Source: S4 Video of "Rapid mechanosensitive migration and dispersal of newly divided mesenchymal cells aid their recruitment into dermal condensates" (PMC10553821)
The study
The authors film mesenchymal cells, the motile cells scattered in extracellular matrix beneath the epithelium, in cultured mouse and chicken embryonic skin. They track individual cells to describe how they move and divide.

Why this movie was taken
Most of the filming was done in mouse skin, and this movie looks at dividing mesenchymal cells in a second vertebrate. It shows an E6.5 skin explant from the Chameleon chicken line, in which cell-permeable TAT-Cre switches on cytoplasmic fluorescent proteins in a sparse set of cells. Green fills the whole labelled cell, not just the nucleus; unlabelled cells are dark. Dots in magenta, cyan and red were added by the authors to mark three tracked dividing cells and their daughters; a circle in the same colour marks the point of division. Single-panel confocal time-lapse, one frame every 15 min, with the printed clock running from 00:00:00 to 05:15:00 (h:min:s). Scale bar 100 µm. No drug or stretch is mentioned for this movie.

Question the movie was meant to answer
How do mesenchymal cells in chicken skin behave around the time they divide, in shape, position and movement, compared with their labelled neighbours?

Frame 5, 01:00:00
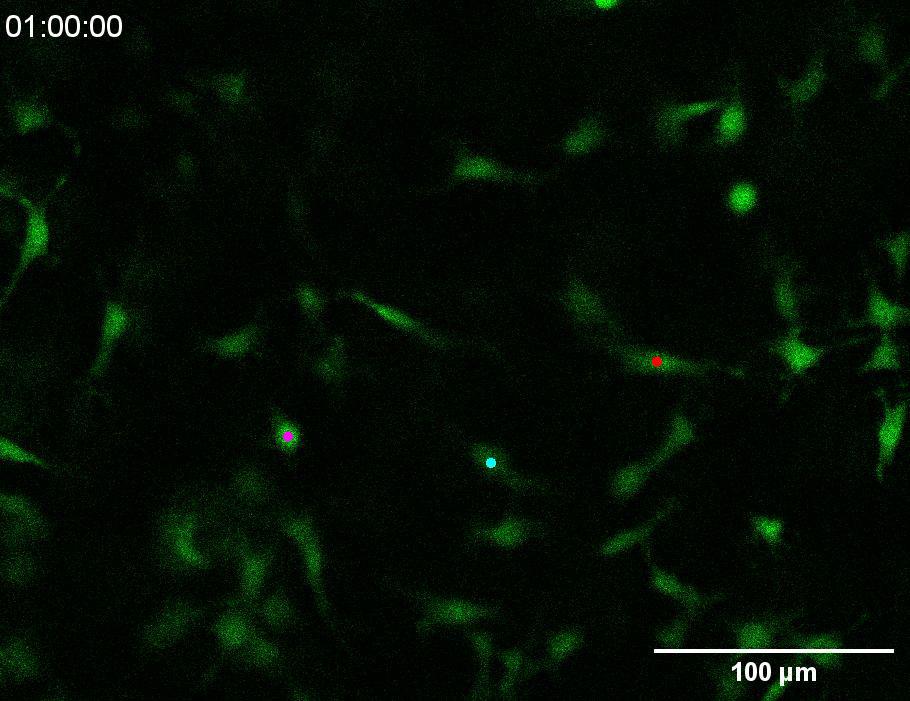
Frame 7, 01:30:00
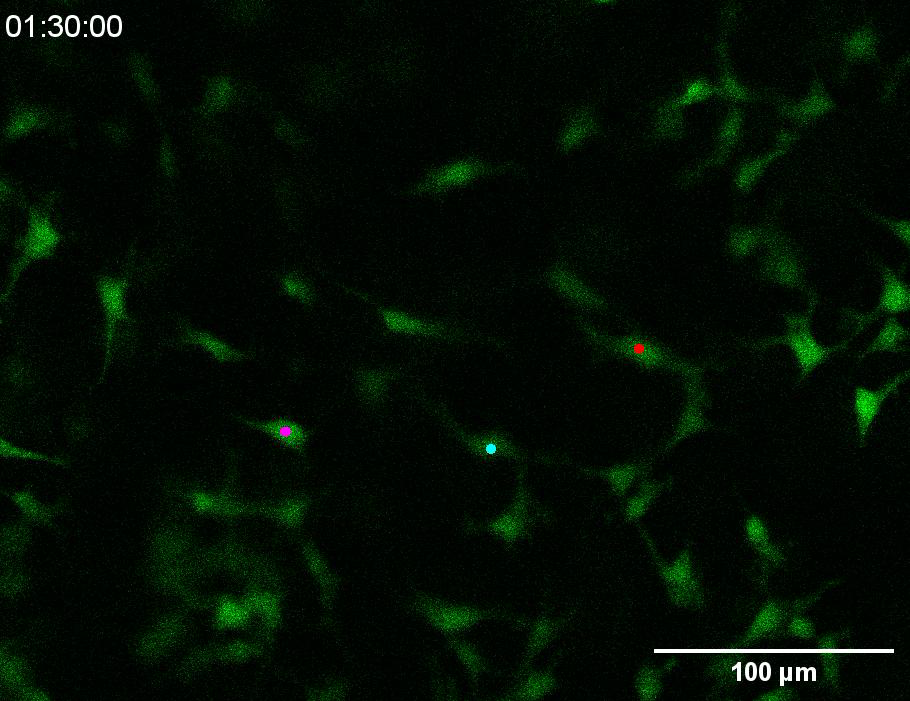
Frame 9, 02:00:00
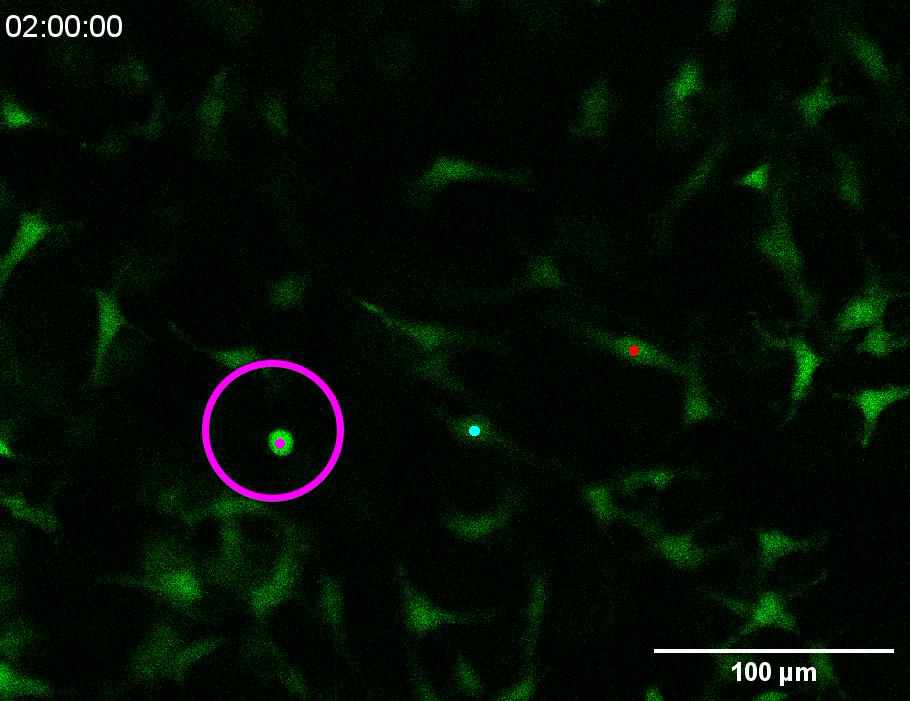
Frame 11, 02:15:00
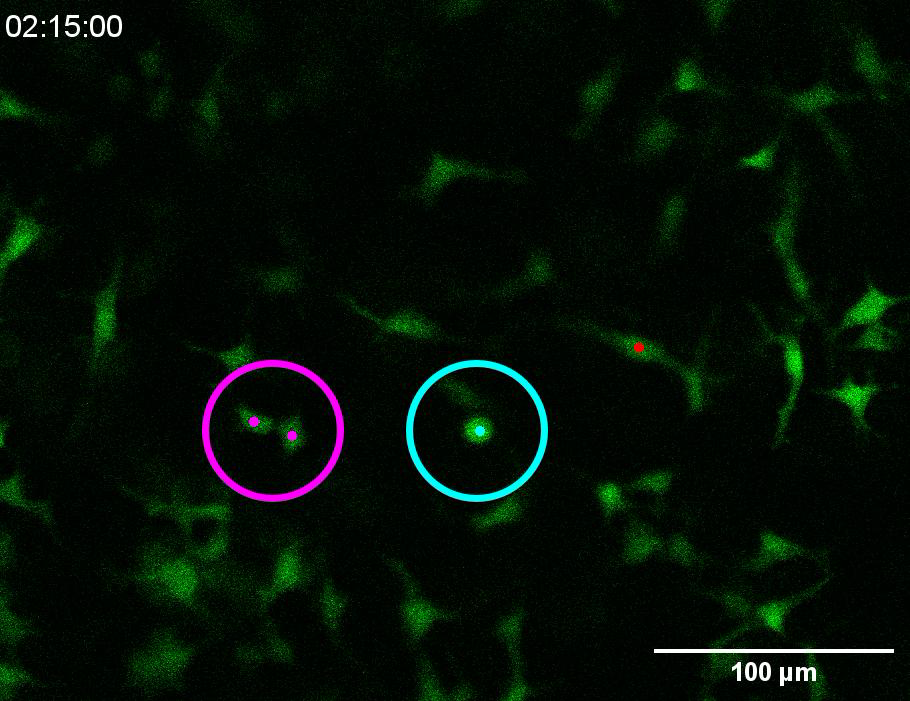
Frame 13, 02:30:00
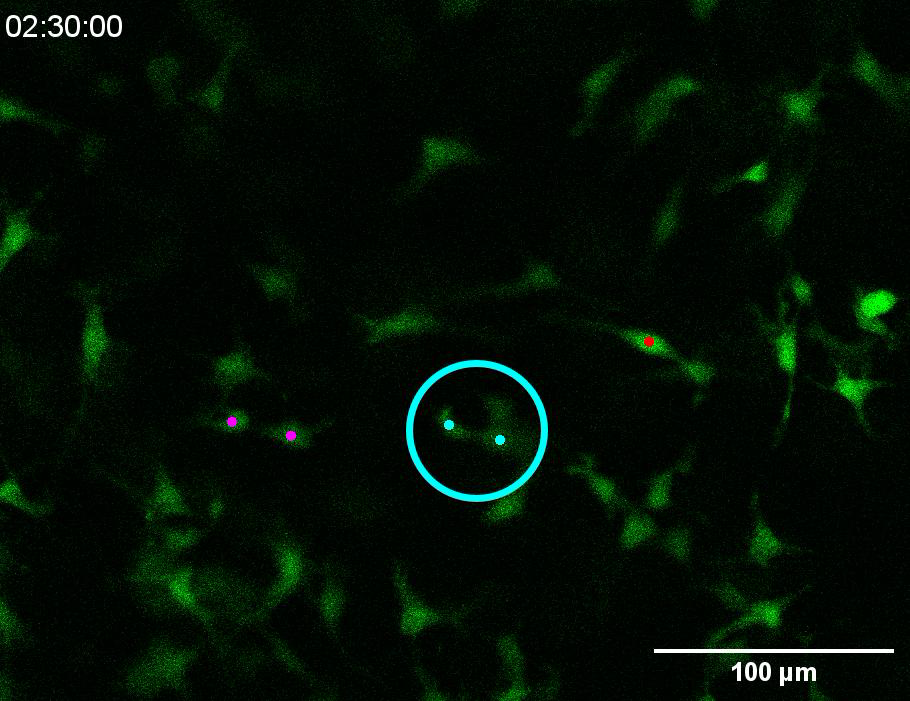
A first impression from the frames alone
Some daughters become small, bright and nearly stationary instead of joining the dispersal. Frames: the sphere at 01:00 divides by 01:15. What looks like its brighter daughter is a compact spindle or wedge from 01:30 to about 04:45 and stays within roughly 25 µm for about three hours, while cells around it change shape and position. Separately, at upper centre, one sister spreads by 04:15 while the other stays a compact bright wedge, almost in place, until 05:15. Inference: division may sometimes yield one dispersing and one parked daughter. The cause could be different adhesion, early fate choice, dense local matrix or stress. Continuity of the first cell across 15-min gaps is probable, not proven.

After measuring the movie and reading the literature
Some newborn skin cells stay compact and linger
In a chicken embryo skin movie, one or two of sixteen newborn connective-tissue cells followed stayed compact and bright for one to three hours, but compact cells were not generally the ones that stayed behind, and one later moved on, so this looks like ordinary variation or a long pause rather than a special fate.

The tests that would decide the cause cannot be run here: the movie is one optical plane with no fate, death or matrix marker, and it ends 75 min after the clearest division. The test that could be run, whether compact daughters are the ones that stay, came out against the idea.

Newborn mesenchymal cells in this skin usually round up, split and travel. The first reader saw two daughters stay small, bright and still, and proposed one dispersing and one parked sister. I measured 8 sister pairs. A daughter that stays compact and bright for at least 45 min occurs in 2 of 8, only one with certain parentage. The proposed combination, one compact and parked with the other seen to disperse, occurs in 0 of 8.

The certain case, L, born at 04:00, covers 112-148 um2 against 182-216 um2 for its sister, with near-equal signal. Neither leaves: 7.1 and 9.7 um in 75 min. The probable case, A, is compact from 01:45 to 04:30, near the smallest 5% of detections. Its flow-corrected displacement at 180 min is 9.9 um, in the slow quarter of automatic tracks, but it then moves off. A nearby second division leaves its parentage short of proof, and its share of the mother's signal is not settled.

Unequal travel is real and clearer in the authors' marked cells: 2 of 3 pairs (80 and 33 um; 85 and 19 um), while both red daughters go far. Yet in the cyan pair the smaller daughter is the traveller. About 30 min after birth, 4 of 8 pairs differ 1.5-fold or more in footprint, so the shape difference alone is not special, though neighbours inflate some values. In other movies net travel differs twofold or more in 2 of 7 pairs, and lags appear in all three. S5, the only one of these showing outlines, has 0 of 2 compact/spread pairs.

The paper reports a frequent short pause, and S1 Fig C plots 23 mouse pairs, about 7 by eye with one near-stationary daughter. The chicken figure S2 could not be viewed. The letters say nothing on this. The nearest outside paper, PMC7619237, ties unequal daughters to mothers that fail to round; these mothers round.

Seen: a difference in re-spreading in one certain pair. Untested: its cause and whether it affects departure. I read it as normal variation or a long pause (0.7). Tracking in depth for several hours after division would test whether late spreading predicts late departure.

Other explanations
1. One dispersing and one parked daughter by fate or adhesion: 0.07. For: travel is unequal in 2 of 3 marked pairs (magenta 80 vs 33 um, cyan 85 vs 19 um; red both far). Against: pattern with compactness shown in 0 of 8 pairs; smaller sister is the faster one in the cyan pair; A resumes movement; no marker.
2. Depth or tilt in a single plane alone: 0.12. For: S2A caption says single z-planes; signal stays similar while footprint falls. Against: stable in-focus outlines over many frames.
3. Dying or stressed: 0.05. Against: no fragmentation or signal loss; A moves, L extends a process at 05:15. No death marker.
4. Early condensate joining: 0.03; no marker, cells isolated.
5. Unequal volume at division: 0.03 for L/R (signal ratio 1.0-1.25). For A, 45.6 vs 28.6 (first measure) and 47 vs 28 (second) at 01:15 favours inequality, but 41 vs 41 at 01:30 does not; not settled.
Separate doubt: A is not the 01:00 daughter, 0.2. Position between the two cells and half-mother signal favour the link; the neighbouring division is against.

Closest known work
PMC10553821 (source, opened): same experiment; reports the pause and dispersal and plots unequal sister travel in mouse. Left over: a sister difference in re-spreading, certain in one pair. 
PMC7619237 (opened, selected passages), nearest outside paper: endothelial and other mesenchymal-like cells that keep their shape through mitosis give daughters of unequal size and motility, while rounding favours near-equal daughters. Here mothers round up and L/R signal is near equal, which agrees with its rounding case. 
PMC6107334 (opened, selected passages): mouse dermal condensate cells change shape and leave the cycle; no sister comparison in the passages read. 
PMC9214262 and PMC5702049 (abstract openings only): asymmetric division in trunk neural crest; sister separation in gut organoids.

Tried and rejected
Drift too small to create the effect. Saturation negligible. Repeated frames removed. Small inheritance not supported for L/R. Permanent parking of A rejected. One-leaves-one-stays for L/R not seen in 75 min. General link between small footprint and low travel: tested across the 3 marked pairs and not supported. Area ratios alone do not mark out A and L: about 30 min after birth, 4 of 8 pairs have a ratio of 1.5 or more (red 1.55, pair at 03:45 1.56, L/R 1.72, A 1.97), partly through merging with neighbours. A check rows where L and R merged were discarded and re-measured in a check. The fixed-threshold sum for the 05:00 pair was contaminated and not used. S2 Fig image unavailable.

